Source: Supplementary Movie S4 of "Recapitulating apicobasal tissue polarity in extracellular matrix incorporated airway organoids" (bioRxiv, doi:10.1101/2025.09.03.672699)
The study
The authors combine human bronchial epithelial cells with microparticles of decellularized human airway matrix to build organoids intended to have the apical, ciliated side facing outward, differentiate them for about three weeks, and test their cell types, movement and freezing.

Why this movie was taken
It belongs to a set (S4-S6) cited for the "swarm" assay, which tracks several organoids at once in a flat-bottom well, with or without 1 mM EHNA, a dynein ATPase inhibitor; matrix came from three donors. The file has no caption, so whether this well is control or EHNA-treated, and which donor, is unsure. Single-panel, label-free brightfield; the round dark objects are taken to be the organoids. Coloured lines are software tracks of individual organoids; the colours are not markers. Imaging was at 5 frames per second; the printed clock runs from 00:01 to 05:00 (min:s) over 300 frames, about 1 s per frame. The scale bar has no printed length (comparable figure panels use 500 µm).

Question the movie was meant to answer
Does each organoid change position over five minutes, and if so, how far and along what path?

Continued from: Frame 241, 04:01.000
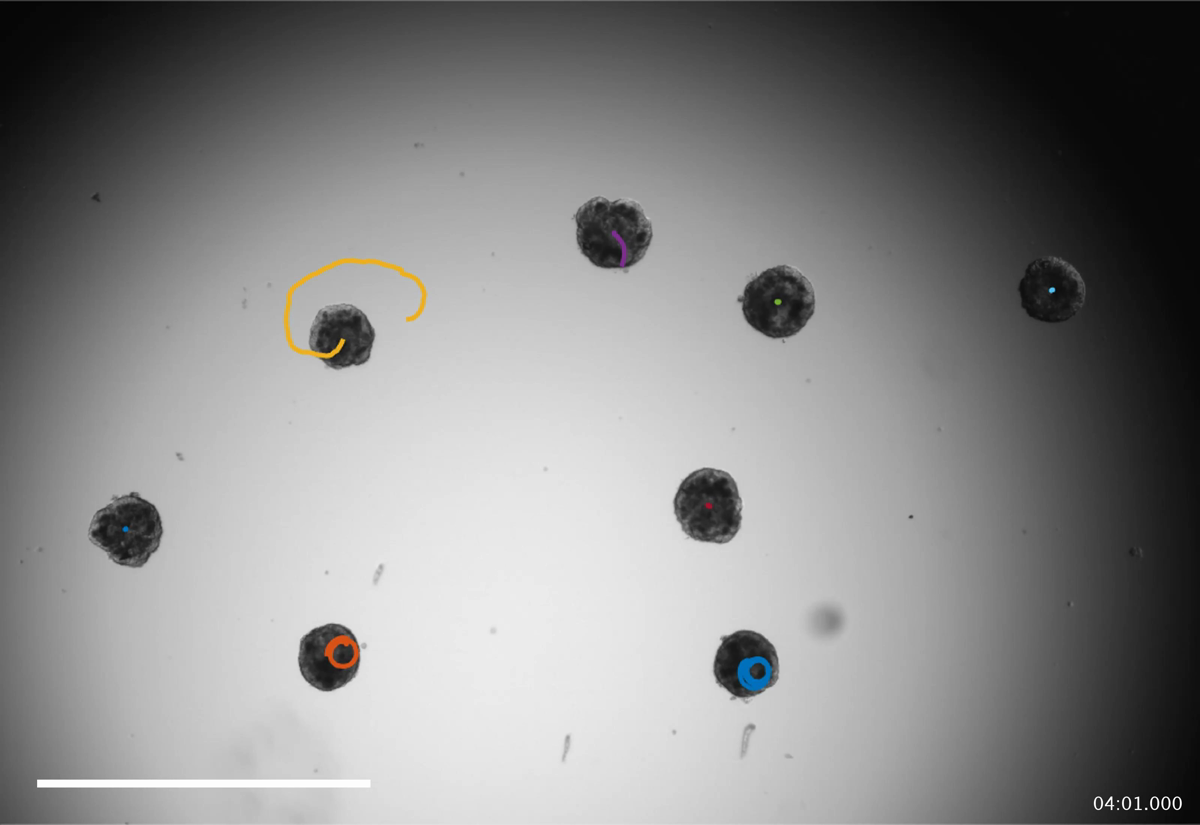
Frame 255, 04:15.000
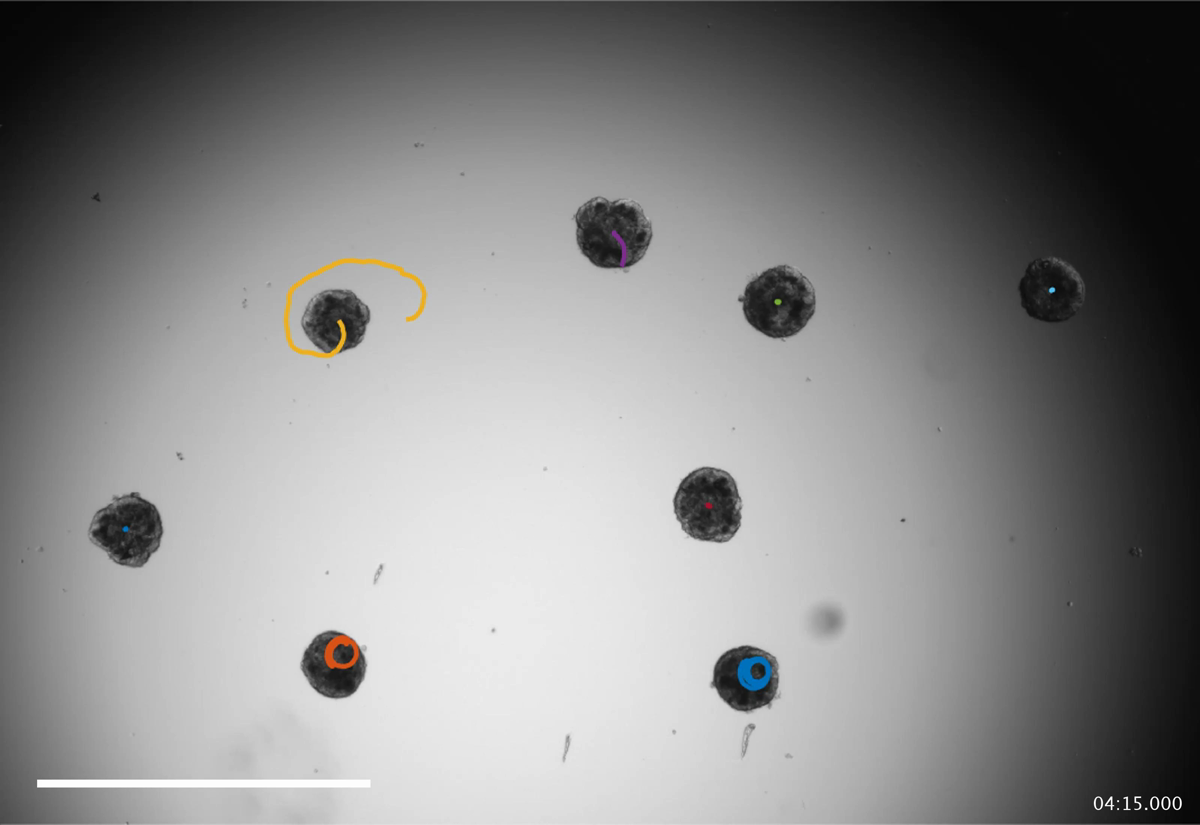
Thrust and torque persist in the two larger-scale swimmers, while the lower-left organoid stalls again. The upper-left organoid bends counterclockwise by roughly 60°, at about 2 µm/s (if the bar is 500 µm), its body rotating by the same amount, and now moves away from the two lower organoids, deeper into its own earlier loop. Unlike its last turn, it keeps its speed, as expected if thrust and twist are delivered together.

The lower-left organoid covers most of its roughly 14 µm in the first 6 s or so, then slows to a creep and stops spinning, so the recovery noted earlier was brief. It comes to rest within about 8 µm of its first stall, facing nearly the same way and with the same face uppermost. That hints at a snag at that spot on the floor, or at something in the medium or floor that opposes it at that orientation, rather than at random fading of beat or a tilt.

The lowest organoid follows its loop at about 1.6 µm/s, its rim projections swinging roughly 60°. Far-side particles drift sideways, across all three courses, so flow does not set them. The other five remain still; treatment remains undecided.

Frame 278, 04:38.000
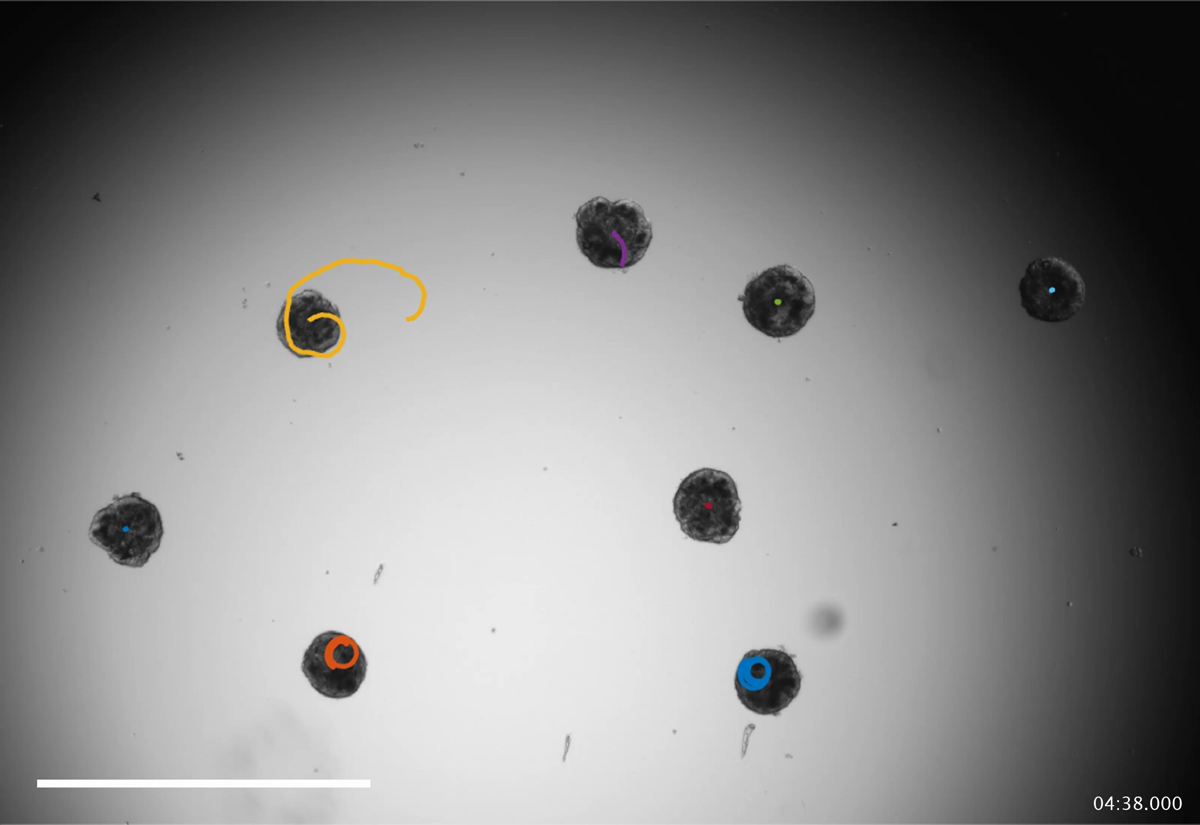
The upper-left organoid's thrust and torque have settled into a tighter balance, winding its path into an inward counterclockwise spiral. It averages about 2 µm/s (if the bar is 500 µm) but turns about a right angle, on a curve about half as wide as its first loop. Tighter turning without lost speed fits a change in how its ciliated patches meet the floor and medium, or a spin axis tilting toward vertical, better than fading beat. It briefly travels the same way as the far-side drift, but faster and on a bending course while nearby debris stays put, so flow is not its main drive.

The lowest organoid moves partly against that drift at about 1.6 µm/s, its body spinning more than 90°, so its drive persists. The lower-left organoid has stopped both travelling and turning near its earlier stall point, with the same face still uppermost, which strengthens the idea of a local snag. Its loose particle slips behind its rim and out of sight while the organoid is still; local ciliary flow, a mucus link or simple settling could do that. The other five remain still; treatment remains undecided.

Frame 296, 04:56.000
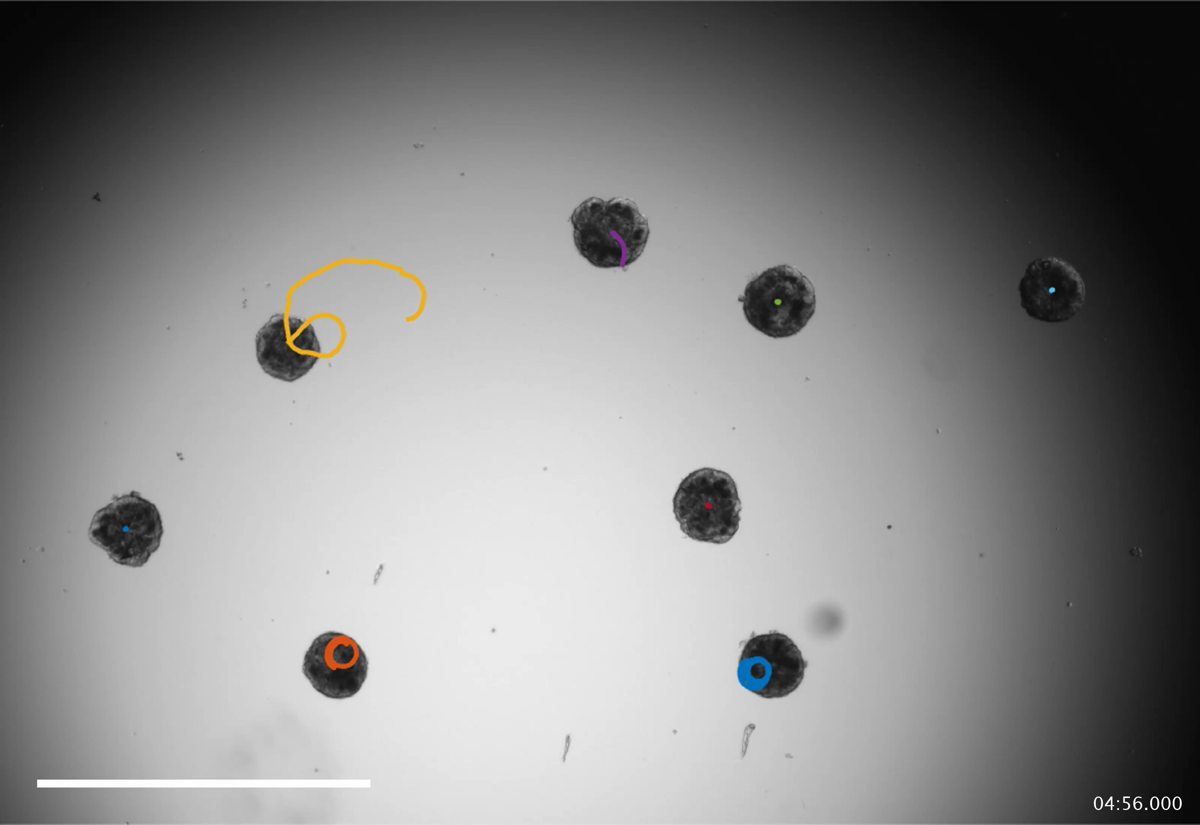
The upper-left organoid breaks out of its spiral: thrust now outweighs twist, so the tightening noted earlier was another passing phase. It moves slowly at first, then reaches about 3 µm/s (if the bar is 500 µm) on a nearly straight course that crosses its own first loop, and its spin slows as it speeds up. Its body now faces nearly the same way as during its earlier long straight run. That recurrence fits torque that depends on how the body sits relative to the floor or medium, more than a random change in beating. Far-side particles drift partly the same way, but at only about 1 µm/s or less, and debris near the organoid stays put.

The lowest organoid continues its counterclockwise loop at about 1.5 µm/s, so its body-fixed drive has lasted nearly five minutes. The lower-left one stays essentially stalled.

The notched organoid creeps about 5 µm sideways in the middle of the interval, and its body turns about 6° counterclockwise, in roughly the proportion of its first run. Weak ciliary drive has probably returned briefly; drift runs partly the same way, but its resting neighbours do not follow it. The other four hold position. Without a matched well, this mixture of swimming, pausing and stillness cannot reveal the treatment.

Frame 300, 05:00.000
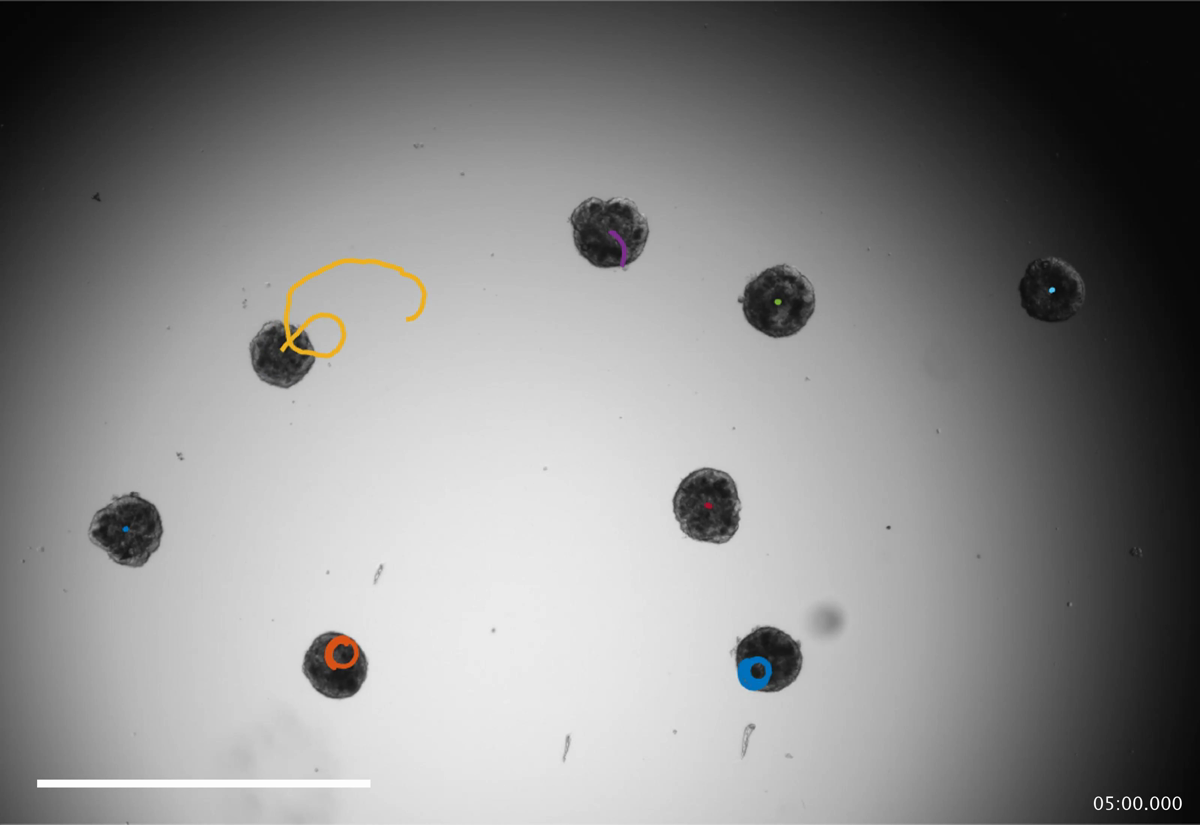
The two persistent swimmers keep their drive to the end. The upper-left organoid runs straight at about 3 µm/s (if the bar is 500 µm), now toward its left-edge neighbour, so thrust still outweighs twist. The lowest advances at roughly 2.5 µm/s as its rim projections swing some 20–30° counterclockwise, again fitting thrust and torque fixed to the body. The other six, including the stalled lower-left and notched organoids, show no clear movement; four seconds is too short to tell whether the notched one's creep was a recovery.

Over five minutes, the upper-left organoid travelled roughly 550 µm for about 200 µm of net displacement. The lowest probably swam nearly as far but stayed within a loop under 50 µm wide. The lower-left traced a similarly small loop intermittently, the notched one ended about 55 µm from its start, and four barely moved. Differences in ciliated-patch arrangement, beating or adhesion probably underlie this spread, but no cilia are resolved, and treatment remains undecided.

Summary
Each organoid is probably a ball of airway epithelium whose outward-facing cilia, driven by dynein and ATP, push on the medium. Unevenly placed or aligned ciliated patches would give net thrust plus torque, hence curved paths. No cilia are resolved, so this drive is inferred from motion. From the first seconds, the eight organoids behaved individually. The notched one swam and turned early, had nearly stalled by 00:57, and crept about 5 µm around 04:45. The lowest circled throughout, slowly at first, and its body spun almost four full turns in step with its orbit. The lower-left one set off shortly before 01:00, paused around 01:43–02:02, closed its loop by about 03:30, and stalled again soon after 04:08. The upper-left one paused briefly around 01:10 and 01:27, cruised, bent back (02:51–03:48), spiralled inward (by 04:38), and then ran straight at about 3 µm/s (taking the bar as 500 µm); its body turned about one and a half times along with its course. Four barely moved. Weak flow carried some particles, but not along these paths.

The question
The movie answers clearly which organoids move and along what path, but only partly how far, because the bar is unlabelled. If it is 500 µm, the upper-left organoid travelled roughly 550 µm for about 190 µm of net displacement, along a wide arc ending in a small loop and a straight run. The lowest covered about 500 µm and the lower-left under 200 µm, each in loops under 50 µm wide, ending about 30–35 µm from their starts. The notched one ended about 50 µm away, and four stayed within about 5 µm. Comparing 00:01 with 05:00 shows net change, while 01:23, 02:51 and 03:48 show the paths. Treatment, donor and the cause of stillness remain unanswered.

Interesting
1. All four travellers turned counterclockwise as viewed. This is probably chance or specific to this well: in companion movies S1, S5 and S6, some organoids circle counterclockwise and others clockwise. That argues against one fixed handedness of airway cilia or of the floor; patch placement on each body explains it more simply. Confidence is moderate, as the companions' treatments are also unsure. Test by counting handedness in many organoids of known treatment and donor.

2. Spin and speed rose and fell together in the lowest, lower-left and notched organoids (correlations of 0.94–0.99), so each kept its own curvature through slow phases and pauses. The lower-left stalled twice at nearly the same place and orientation, with the same face uppermost. A stable, body-fixed ciliary pattern explains the curvature, and a floor snag the stalls. Confidence is moderate to high for the curvature, low to moderate for the snag. The upper-left one lacked this coupling, spinning least on its straight runs, which came at similar body orientations. In other airway-cell biobots, circling is a persistent state that seldom switches directly to straight travel (PMC10811512). Test by high-speed imaging of beating, then staining the same organoids for acetylated tubulin and relating patch position to path.

3. A loose particle kept pace with the lower-left organoid (about 02:02–04:01) while nearby debris stayed put, then slipped behind its rim during the last stall. A slack mucus tether or local ciliary flow could carry it, so beating may have continued during pauses. Confidence is low, from one particle. Test with tracer beads, mucin labelling and mucolytic treatment.

